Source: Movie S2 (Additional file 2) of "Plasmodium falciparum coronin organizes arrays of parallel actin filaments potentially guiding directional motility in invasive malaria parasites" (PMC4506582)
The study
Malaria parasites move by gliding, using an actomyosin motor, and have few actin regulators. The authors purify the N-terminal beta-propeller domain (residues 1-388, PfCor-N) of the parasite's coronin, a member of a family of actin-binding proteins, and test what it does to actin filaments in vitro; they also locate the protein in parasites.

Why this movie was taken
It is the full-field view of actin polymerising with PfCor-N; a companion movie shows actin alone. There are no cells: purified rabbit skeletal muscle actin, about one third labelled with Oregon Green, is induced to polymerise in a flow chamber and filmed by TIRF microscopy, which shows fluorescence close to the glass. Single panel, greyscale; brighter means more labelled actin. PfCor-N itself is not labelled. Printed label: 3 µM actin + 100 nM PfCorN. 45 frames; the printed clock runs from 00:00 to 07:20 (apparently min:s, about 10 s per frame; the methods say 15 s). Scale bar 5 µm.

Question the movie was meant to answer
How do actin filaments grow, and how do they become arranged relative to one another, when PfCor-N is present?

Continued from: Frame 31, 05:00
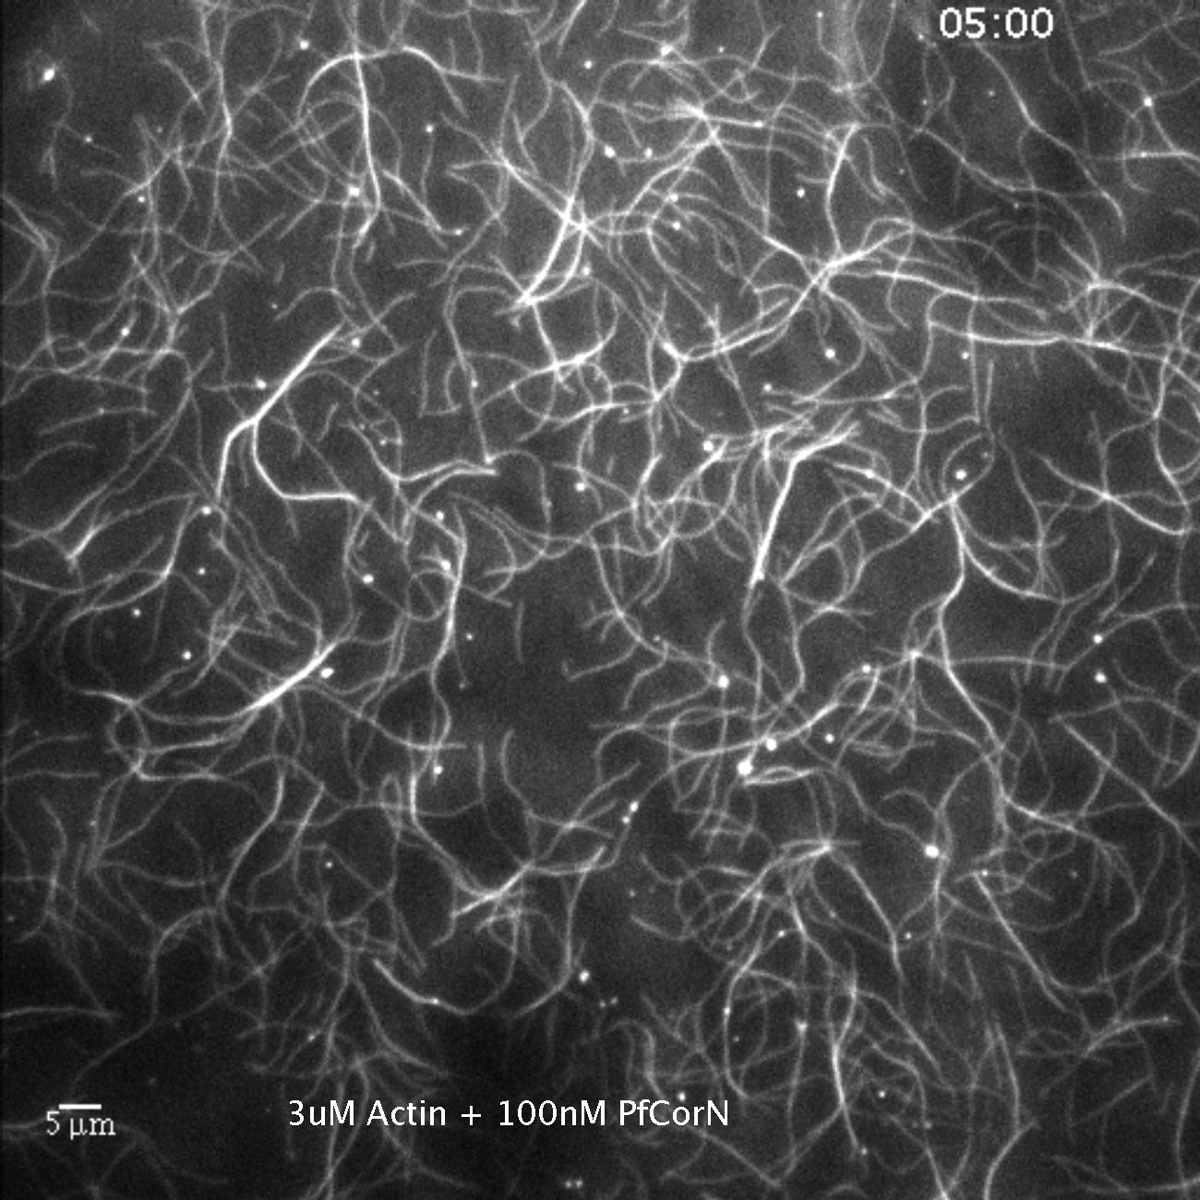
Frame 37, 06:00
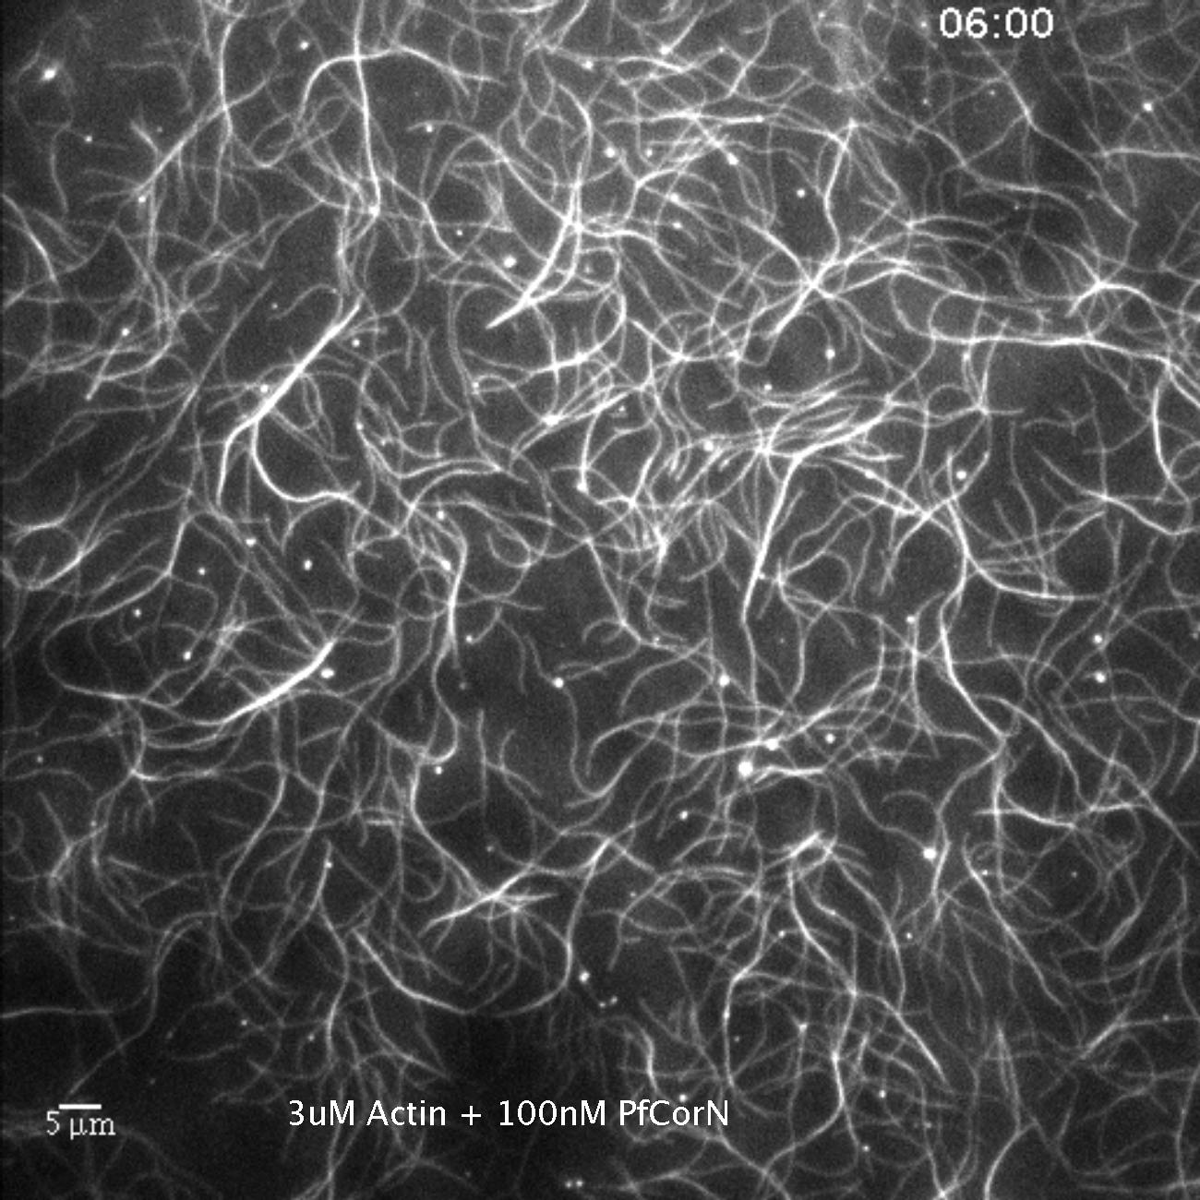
Elongation and zippering continue inside an increasingly crowded web, and some bundles lengthen while others lose contacts. The pair enclosing the slit keeps its upper strands partly apart, but a bright shared tail, emerging beyond the old lower junction since about 05:10, reaches nearly 4 µm at 05:30 and 6 µm at 06:00. Zippering there stalled only locally. The tip advances at about the early rate of single filaments, so filament ends probably grew onward together, though sliding or capture could contribute.

The looped bundle's stem also extends by about 4 µm and becomes broader and brighter while its fork persists, so it is probably recruiting filaments sideways as well as growing at its tip. The first rod lengthens downward as its upper end meets a broad brush of roughly parallel filaments, not packed into one cable.

Bonds still fail: the strand linking the large radiating junction to its neighbour holds until 05:20, then comes apart by 05:30 into thin strands, leaving a short arm. The long cable near the right edge survives, probably because many overlapping contacts share the load. Sparse PfCor-N crosslinks would explain this mix.

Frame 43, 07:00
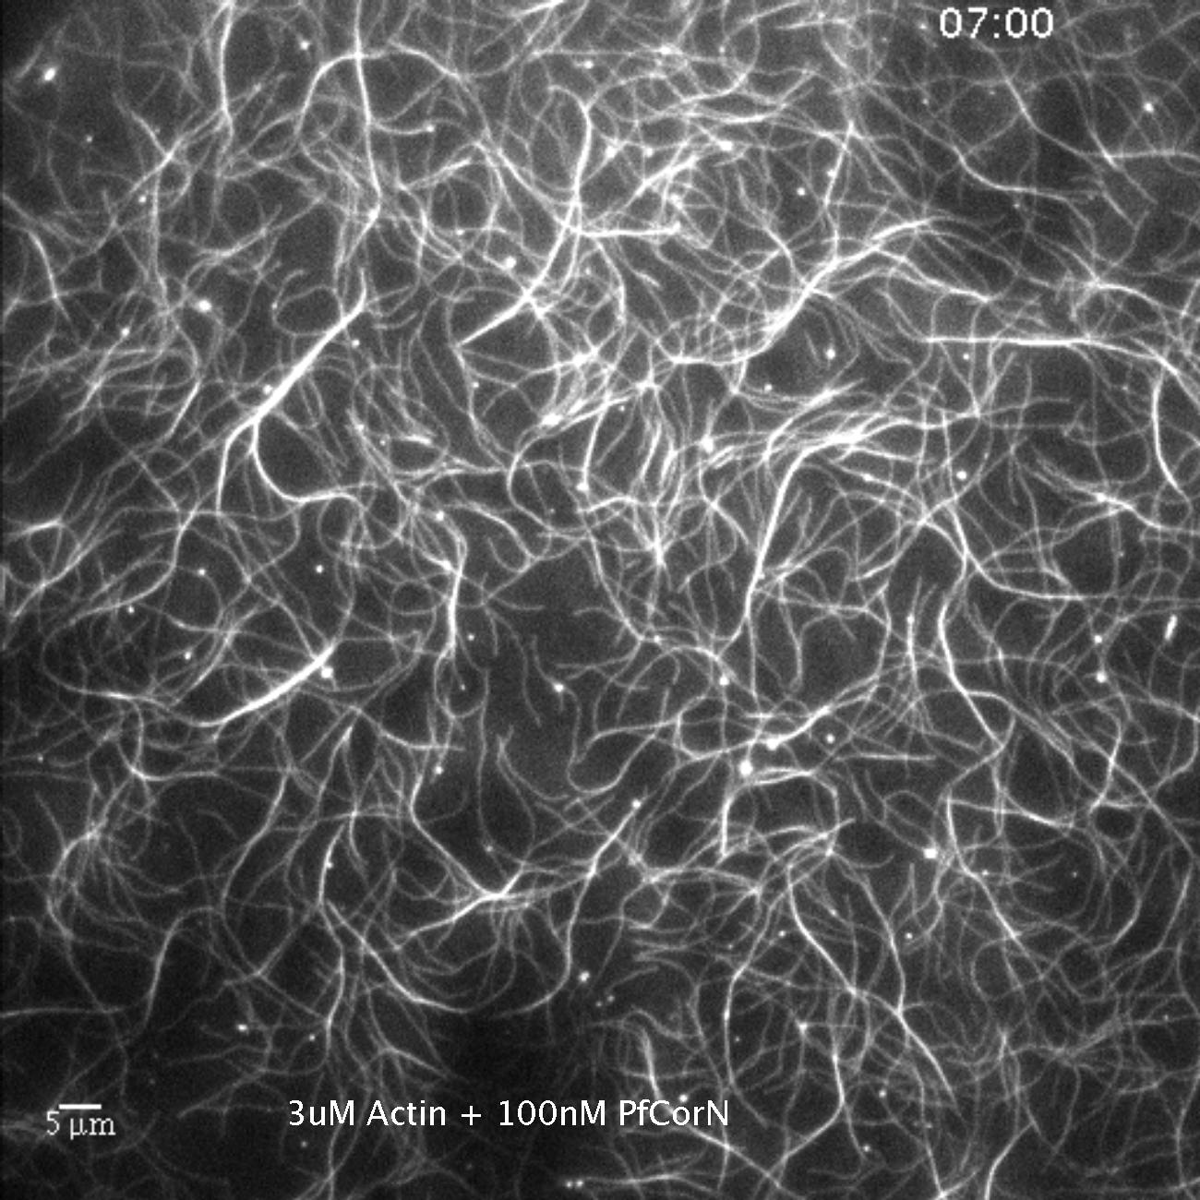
Zippering is now realigning whole junctions as well as joining pairs. The large radiating junction loses its star shape from about 06:30, and by 07:00 most of its bright filaments run along one diagonal cable. Its arms probably swung together as new side contacts pulled them into register, although filaments elongating along an existing bundle could contribute.

The first rod keeps its shaft while its upper end bends into the brush, part of which has condensed into a brighter strand continuous with it. The slit pair's shared tail reaches roughly 4 µm further, still near single-filament pace, but thins toward its tip, as if only one or a few filaments lead. Other filaments splay from it, so lateral binding remains incomplete.

The right-edge cable persists as its inner end straightens, but the nearby upper junction dims and disperses. The looped bundle keeps its fork in the same place while its stem, now the thickest bundle in the field, lengthens by about 2 µm and splays at its tip. Gaps keep filling, so polymerisation or landing continues. Reversible PfCor-N crosslinks probably explain this remodelling; the actin-alone companion shows filaments crossing for minutes with little of this merging.

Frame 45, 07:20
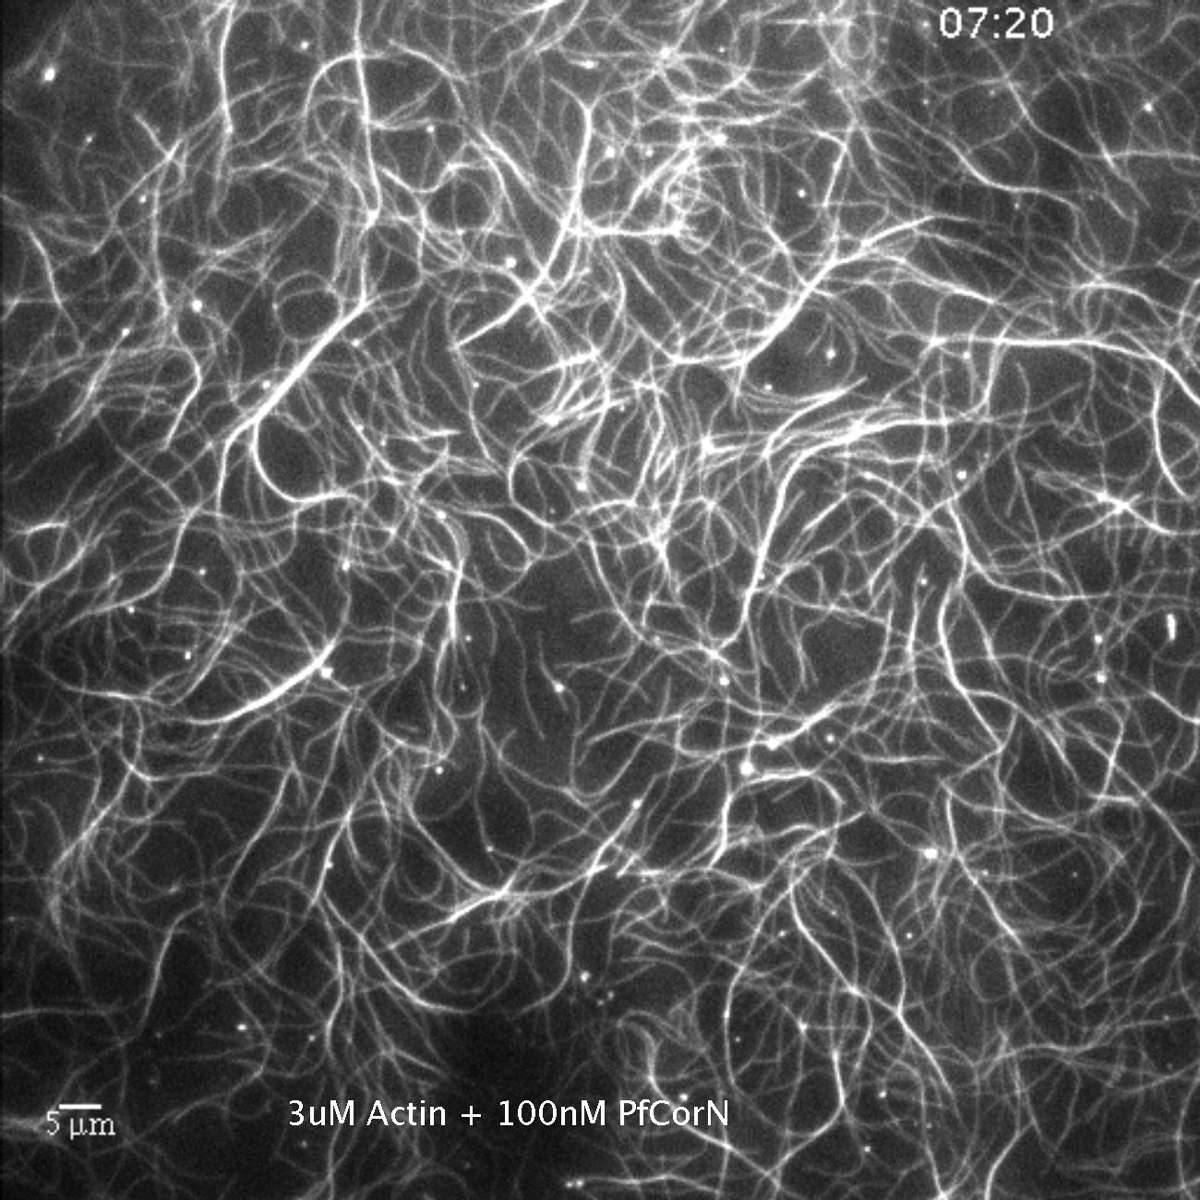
The network is now reshaping mainly by local zippering and fraying around persistent bundles; 20 seconds is too short, and the web too crowded, to measure elongation. The diagonal cable made from the radiating junction tightens further: its loosely splayed lower end gathers by 07:10 into a compact, bright tip, still condensed at 07:20. At the first rod, the shaft holds while some strands in the brush at its upper end spread apart. The right-edge cable keeps its core and inner stretch, and its outer stretch brightens, probably by gathering filaments. The looped bundle is unchanged.

Multiple contacts probably stabilise the cores, while filament ends with fewer contacts exchange partners. Across the movie, filaments lengthened at about the actin-alone rate, then progressively aligned into loose, partly reversible bundles. About a fifth of the traceable filament length now exceeds twice single-filament brightness. In actin alone at 07:20 the figure is only about 1-2%, against about 9% here at 03:00, when the field held as much filament. Crossings alone therefore do not explain the bundling, nor would crowding if the buffers match. PfCor-N is the likely crosslinker, although its binding is not seen.

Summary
Purified actin built this network without cells: monomers nucleated filaments, which elongated, swung into neighbours and partly joined side by side. At 00:00, filaments were mostly separate, 3-5 µm long and randomly oriented. They gained about 4.2 µm per minute on the printed clock, reaching about 11-15 µm by 02:00. Later, bundle tips still advanced at roughly 2-4 µm per minute, so monomer addition continued inside the crowded web.

A V-shaped pair closed into a rod of about two filaments by 00:30 and remained to the end. From 02:10, two filaments joined into a looped, forked bundle whose stem grew from 3 µm at 02:30 to about 20 µm by 07:00. Bundles joined into longer cables by 05:00, and from about 06:30 a star-shaped junction realigned into one diagonal cable. Some contacts frayed or broke, while many filaments stayed single.

Growth probably promoted bundling by giving filaments more reach and overlap. Sparse, reversible PfCor-N crosslinks would explain how chance contacts became lasting but loose bundles. PfCor-N itself was not visible, so its binding is inferred.

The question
With PfCor-N, filaments elongate at about the same rate as in the actin-alone companion (4.1-4.4 against 3.7-4.4 µm per minute), then progressively align into loose, forked bundles within a web of single filaments. The absolute rate is uncertain, because enlargements of the same frames are timed at 13 s each, giving about 3.2.

The bundling is largely absent from actin alone. With equal traced filament length, about 9% exceeded twice single-filament brightness here (03:00), against about 1.4% in actin alone (07:20); here it reached about 21% by 07:20. Methylcellulose can bundle actin above about 0.2% (PMC2443286), but a shared crowding agent would act in both chambers. These are single movies, and identical buffers are assumed.

The arrangement is probably parallel in at least two bundles. In the first rod until 03:30, one end stayed fixed while the other grew at filament pace; in the looped bundle, the fork and an arm's free end stayed put while the stem tip advanced. Barbed ends grow fastest, and pointed ends often pause (PMC4375888), so the growing ends probably face the same way. Most other bundles have unknown polarity. More filaments were present at 00:00 than in actin alone, but start delay, nucleation and landing cannot be separated.

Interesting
1. The looped bundle's fork stays within about a micrometre of one place from 02:30 to 07:20 while its stem grows several-fold. Bundle extension there is tip growth, not unzipped arms closing. Confidence is high for the fixed fork, moderate for its cause: bending or anchoring may balance adhesion. Measuring fork curvature across PfCor-N doses and weaker-anchoring surfaces would test this.

2. The star-shaped junction turns into a diagonal cable after 06:00. Crosslinks may release and rebind fast enough to let whole junctions realign. I am fairly confident of the rearrangement, less so of its cause. Single-molecule imaging of labelled PfCor-N could measure residence times; washing out free PfCor-N could test reversibility.

3. A few bundles thicken while many nearby filaments stay single. Existing overlaps may favour further PfCor-N binding, or long filaments may simply meet more often. Confidence is moderate for the uneven outcome, low for cooperativity. Two-colour imaging could compare PfCor-N density on single and bundled filaments, with simulations of non-cooperative encounters as a baseline.

